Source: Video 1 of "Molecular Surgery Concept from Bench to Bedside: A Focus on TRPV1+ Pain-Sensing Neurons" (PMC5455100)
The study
A review of how potent agonists such as capsaicin and resiniferatoxin act on cells carrying TRPV1, a non-selective cation channel that lets Ca2+ and Na+ into the cell, and of possible medical uses. The filmed experiment was originally published by the same group in 2016.

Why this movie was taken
To follow cell structure live during agonist treatment. Cultured MCF7 human breast cancer cells were transiently transfected with a TRPV1-GFP construct, so only some cells are green; green marks the tagged channel. Non-green cells have only the low level of TRPV1 that MCF7 cells make themselves. Cells were treated with 50 µM capsaicin. Single panel: green fluorescence over a grey transmitted-light image, 120 frames. The paper describes a period of about 10 min; the exact frame interval, the frame at which capsaicin was added and the scale are not given. The file's own caption is empty; it was matched through the text and the related figure.

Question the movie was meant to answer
Does capsaicin change the shape or structure of the cells, and do green and non-green cells differ?

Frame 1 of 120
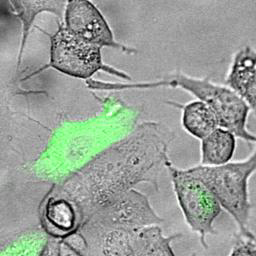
These MCF7 breast cancer cells carry two very different doses of TRPV1, so the culture holds its own comparison. TRPV1 is a tetrameric channel made in the endoplasmic reticulum (ER) and delivered to the plasma membrane. Capsaicin crosses membranes, binds within the channel's transmembrane region and opens it; Ca2+ and Na+ then run down their gradients into the cell, and channels in the ER can also leak stored Ca2+. The experiment asks whether that load overwhelms the pumps and disturbs the cytoskeleton, organelles and volume control, and whether cells with only native TRPV1 escape.

For now the transfected cells look intact. The strongest expresser is flat, spread and attached, with TRPV1-GFP throughout the cell except for a dimmer nucleus; its signal is too saturated to separate surface channel from ER. A weaker expresser holds the tag in patches beside its nucleus, probably in ER or Golgi. Non-transfected neighbours range from spread cells with granular cytoplasm to compact cells with thin processes, and a few are already rounded or vacuolated. The bright, refractile body enclosed beside the strong expresser is possibly a dying or engulfed cell. Such features, present from the start, cannot be credited to a later response, although the time of capsaicin addition is unknown.

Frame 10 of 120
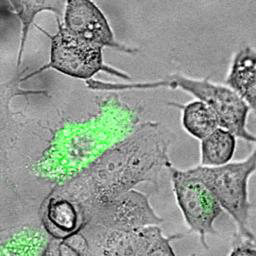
The strong TRPV1-GFP expressers are probably responding to capsaicin already: the compartment carrying the channel is breaking up while the cells stay attached. In the large cell, the smooth TRPV1-GFP signal first turns grainy at the end nearest its nucleus, within the first few frames, then at the far end, and then becomes mottled with small bright bodies around the nucleus. The other strong expresser also becomes granular. Much overexpressed channel normally resides in the ER, and a potent agonist vesiculates the ER and mitochondria of TRPV1-bearing sensory neurons within a minute of the Ca2+ rise [PMC5039500], so vesiculating ER is the likeliest reading. Swelling organelles could contribute; a slight focus change or bleaching of the saturated signal could exaggerate the texture.

The large cell's margin also draws in slightly and becomes fringed with thin strands, probably retraction fibres left as cortical actin rearranges and adhesions hold.

Non-transfected cells keep their outlines and processes, and the weak expresser changes little, so damage so far tracks channel dose. If the movie spans about 10 minutes, this took under a minute.

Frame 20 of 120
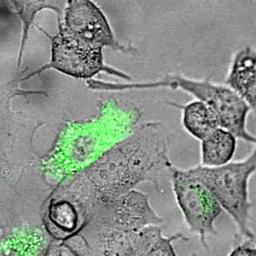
The strongest TRPV1-GFP expresser is now losing its hold on its own surface: the plasma membrane lifts off the actin cortex and balloons out as blebs. A thin-walled dome rises from the flank near the nucleus and keeps enlarging, while a smaller one swells at the end nearest the nucleus as the granular cytoplasm there draws inward. Na+ entering through open channels probably brings Cl- and water with it, raising pressure, while Ca2+ may weaken the cortex and its membrane links, for example through calpain. The large bleb shows no sign of retracting, which suggests the cortex is not being rebuilt beneath it.

That bleb is clear and carries almost no visible TRPV1-GFP, so it is probably filled with fluid cytosol while the fragmented, channel-rich ER stays behind. Its membrane may still hold channels too sparse to see beside the saturated signal.

The other strong expresser becomes clumpier, and small pale lobes bulge from its margin, so its cortex is probably beginning to yield as well. The weak expresser and most non-transfected cells keep their shape; a few of their thin processes fade, possibly through a focus shift.

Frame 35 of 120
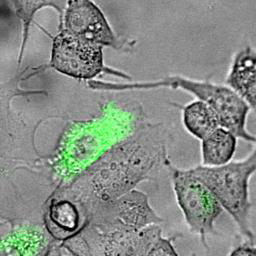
Both strong TRPV1-GFP expressers are now blebbing, so cortical failure is not peculiar to one cell. The second one's early lobes give way to a distinct, pale, rounded bleb beside its fragmented channel compartment. In the largest cell, cytoplasm draws away from the surface as the blebs spread. The channel-filled mass at the end nearest the nucleus pulls steadily inward, packing bright bodies along the margin and leaving pale membrane strands where it had been attached. Ca2+-driven actomyosin contraction and failing adhesions could both produce this, alongside collapse of the fragmented ER. The flank bleb widens by about a fifth, yet its outer edge stays put: it spreads along the flank and into the space the cytoplasm leaves. Contraction may therefore feed it as much as fresh swelling does. A fainter bleb becomes clearer at the far end of the cell, arguing for cell-wide cortical weakness. Retained TRPV1-GFP does not prove an intact membrane, because the tag is itself membrane-bound.

The weak expresser remains spread. Non-transfected cells are not entirely static: a flat neighbour draws back one edge and shows a round vacuole-like body, while another cell's process thins. Ordinary motility or a mild response through native TRPV1 could explain this; neither cell shows comparable blebbing or collapse.

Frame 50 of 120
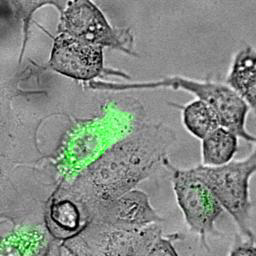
The strong TRPV1-GFP expresser settles into a failed state rather than recovering: its cytoplasm has almost stopped contracting, yet its surface keeps yielding. The flank bleb grows only a little, while a second large bleb swells beside the retracted end nearest the nucleus, among the strands left there, and reaches about half the flank bleb's width. The faint bleb at the far end widens slightly. Pressure is probably finding further weak stretches of cortex. Blebs on many healthy cells retract within one to two minutes as actin and myosin reassemble beneath them [PMC4632591]; here none does, perhaps because Ca2+ stays high or ATP is failing. The channel-filled compartment remains in bright fragments around the nucleus, with no sign of the ER rejoining. The other strong expresser also keeps its rounded bleb.

Non-transfected cells are still building structure. One compact cell fans out a ruffled protrusion with thin spikes, and a small flat cell raises ridges that look like dorsal ruffles. Both imply working actin, whether or not capsaicin stimulates it. The weak expresser keeps its outline; its perinuclear patch narrows slightly, possibly through bleaching or a focus shift.

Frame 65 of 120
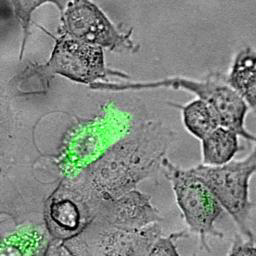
The strong TRPV1-GFP expressers keep swelling slowly, and neither takes back any of its blebs. In the largest cell the flank bleb grows very slightly and the bleb at its nuclear end becomes a nearly complete sphere. Smooth, round contours are what a membrane under pressure takes on without a cortex to shape it. Because both blebs still enclose clear fluid with a continuous outline, gross rupture is unlikely, though small leaks would go unseen. Their slow growth probably reflects continuing salt and water entry. The faint dome at the far end spreads outward and becomes harder to trace, perhaps through thinning contrast or a focus change. The other strong expresser's established bleb pushes farther out beside its fragmented TRPV1-GFP, so the two cells are failing in parallel.

Non-transfected cells remodel instead. The small flat cell's ridges fade as its edge turns ragged, as transient dorsal ruffles would; a compact granular cell becomes angular, and its partner's ruffled fan turns into curled spikes. The weak expresser stays spread.

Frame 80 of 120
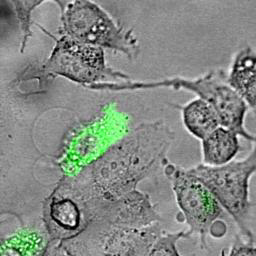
The weak TRPV1-GFP expresser now begins to fail as well, so its low channel dose probably delayed the injury rather than preventing it. Round blebs appear along its side and on a process at the corner it shares with a non-transfected neighbour, within a few frames of one another. The largest forms out of a thin process at its far edge: the process beads and swells into a sphere, which widens about fourfold in roughly a minute, growing a little more slowly by the end as pressure and membrane tension perhaps approach balance. Fewer channels would load Ca2+ and Na+ more slowly, taking longer to exhaust the pumps and loosen the cortex. These blebs look denser than the pale ones on the strong expressers, perhaps because their cytosol is less diluted, though height or focus could contribute. The tagged compartment stays beside the nucleus without obvious new fragmentation, so blebbing does not require its visible breakup.

The strong expresser keeps its large blebs, with slight growth at most. Non-transfected cells show no clear comparable blebbing: one compact cell reshapes its spikes into a broader ruffled edge, while another cell's thin process shortens, within ordinary motility.

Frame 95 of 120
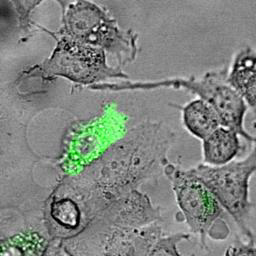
The second strong TRPV1-GFP expresser changes most now: its tagged channel loses about 60% of its fluorescence in little over a minute, while signal in the other two expressers hardly changes. That rules out ordinary bleaching across the field. The fragments stay sharp as they dim, which argues against simple defocus. Acidification of the cytosol as metabolism fails could quench the GFP, and loss or dispersal of tagged membrane could contribute; nothing here separates these. Its bleb spreads outward as its outline fades, so fluid entry probably continues, though a leak cannot be excluded.

The largest expresser is also still taking on fluid. Its flank bleb steps outward early in the interval and then holds, with a fainter, still continuous outline, while its neighbouring bleb barely changes. Salt and water probably keep entering through open channels or leaks that failing pumps cannot offset. In the weak expresser, the largest bleb grows, turns paler and loses its roundness, as if its cytosol were being diluted and its membrane pressed against a neighbouring process; its smaller blebs stay put, so this cell is moving toward the strong expressers' state.

Non-transfected cells still remodel without comparable blebbing. One withdraws a thin process, leaving a small remnant, while others raise spiky ruffles and curved edges, so their actin machinery still works.

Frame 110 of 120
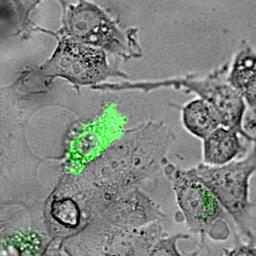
The strong TRPV1-GFP expresser has probably come close to a pressure balance, but its cell body is still losing its grip. The flank bleb's outer edge barely advances, while the channel-packed end nearest the nucleus draws inward a little and the bleb there shifts with it, as expected if the last adhesions are yielding. At the far end, a broad, pale dome can be traced again, meeting the neighbouring cell along a sharp edge. It may be the dome that was hard to trace earlier, now larger or better focused, so its earlier fading need not have meant rupture or retraction.

The other strong expresser's TRPV1-GFP stops dimming and stays at between a third and two fifths of its earlier level, in separate clumps with no sign of a rejoined ER. The loss was therefore limited rather than complete, as if part of the tagged compartment were spared. Its bleb outline is now too faint to follow reliably. The weak expresser's blebs neither grow clearly nor retract, so its cortex is not recovering either.

Non-transfected cells still reshape actin: one folds its spiky ruffle into a hooked loop, another gathers several fine spikes into one, and a flat cell loses its distinct lobed edge. None blebs comparably.

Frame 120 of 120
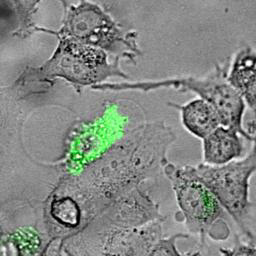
The strong TRPV1-GFP expresser's two neighbouring blebs probably merge in the final moments, leaving one larger sphere. The bleb at the end nearest the nucleus grows faint but persists almost to the end. Then, over the last two frames, about 10 s, the flank bleb pushes outward, its outer wall briefly appears continuous with the smaller bleb's wall, and the smaller outline disappears as the flank bleb rounds up at a larger size. That sequence is what two pressurised membrane domes would do if the attachment pinning them apart gave way and their contents pooled; the gain in size is roughly what pooling predicts. Bursting of the small bleb beside independent growth of the large one is less likely but not excluded, and without a dye to report membrane integrity small leaks stay open. The far-end dome becomes rounder, as tension would shape a membrane without cortical support.

The other strong expresser keeps its TRPV1-GFP in separate fragments, and the weak expresser's blebs persist, so neither visibly recovers. Non-transfected cells still remodel: a hooked ruffle breaks into curled spikes and a fine spike lengthens. The neighbour bordering the weak expresser turns irregular along one edge, through ruffling or perhaps mild blebbing.

Overall, structural injury follows TRPV1 expression, appearing earlier and more severely at high dose. That fits channel-driven overload, though the movie measures neither Ca2+ nor death.

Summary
Capsaicin opens TRPV1, and the Ca2+ and Na+ that enter can overload a cell's pumps, organelles and cortex. The movie shows the structural outcome but not the ions. Times below assume 120 frames span about 10 minutes; the moment of capsaicin addition is unknown.

Strong TRPV1-GFP expressers changed first. By frame 10 (about 45 s) their smooth channel-bearing compartment, probably ER, became granular. By frame 20 (1.6 min) the largest cell raised a clear bleb and the second strong expresser showed small lobes, with a distinct bleb by frame 28 (2.3 min). The largest cell's cytoplasm drew inward, mostly by frame 50 (4 min), while its blebs persisted or grew, so swelling outlasted contraction. The weak expresser began to bleb at frames 65 to 68 (about 5.5 min), as expected if fewer channels load a cell more slowly. Between frames 80 and 98 the second strong expresser lost almost two thirds of its TRPV1-GFP signal, unlike the other two. In the last two frames, two neighbouring blebs on the largest cell probably merged. No expresser visibly recovered. Non-transfected cells kept reshaping ruffles and processes throughout, so their actin machinery still worked.

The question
The movie answers partly. Structure clearly changes in TRPV1-GFP cells during the recording: frames 1 to 20 show fragmentation and the first bleb, frame 28 shows blebs on both strong expressers, and frames 65 to 95 show the weak expresser following. Non-transfected cells also change shape, but by ruffling and moving processes, without clear comparable swelling or collapse up to frame 120. The two groups therefore differ, and severity tracks expression. In other work, 10 µM capsaicin killed TRPV1-transfected HeLa cells in a necrosis-like way but not wild-type ones, whereas 100 µM killed both within a day [PMC5996173], so survival for ten minutes at 50 µM does not prove lasting escape.

The movie cannot prove that capsaicin is the cause. It has no marked addition, vehicle control or TRPV1 blocker, and only three expressers are followed. Pale rounded edges beside some compact non-transfected cells, and a late irregular edge on the weak expresser's neighbour, could also hide mild blebbing; one bleb lies on a process where those two cells meet.

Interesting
First, one bleb disappeared in the same two frames as its neighbour enlarged, after their outer walls briefly appeared continuous. Merging of the two fits best; bursting of one beside growth of the other is possible. I am confident of the timing and moderately confident of merging. Faster three-dimensional imaging with a membrane marker, a cytosolic dye and a membrane-impermeant dye would separate these.

Second, the weak expresser blebbed without obvious breakup of its tagged compartment. Cortical failure may not require ER fragmentation, or may need less Ca2+. My confidence is moderate, because this is one cell, its untagged ER is invisible and its largest bleb touches a neighbour. Separate ER and membrane markers with Ca2+ imaging, across a range of expression levels, would test it.

Third, some non-transfected cells became more ruffled and spiky. Native TRPV1, off-target effects of 50 µM capsaicin, or ATP from injured neighbours could stimulate actin; MCF7 cells without added TRPV1 do answer capsaicin with brief Ca2+ transients [PMC5481018], but ordinary motility is equally possible. My confidence in a true response is low. Vehicle, TRPV1 knockout or antagonist, and apyrase to remove ATP would distinguish these.

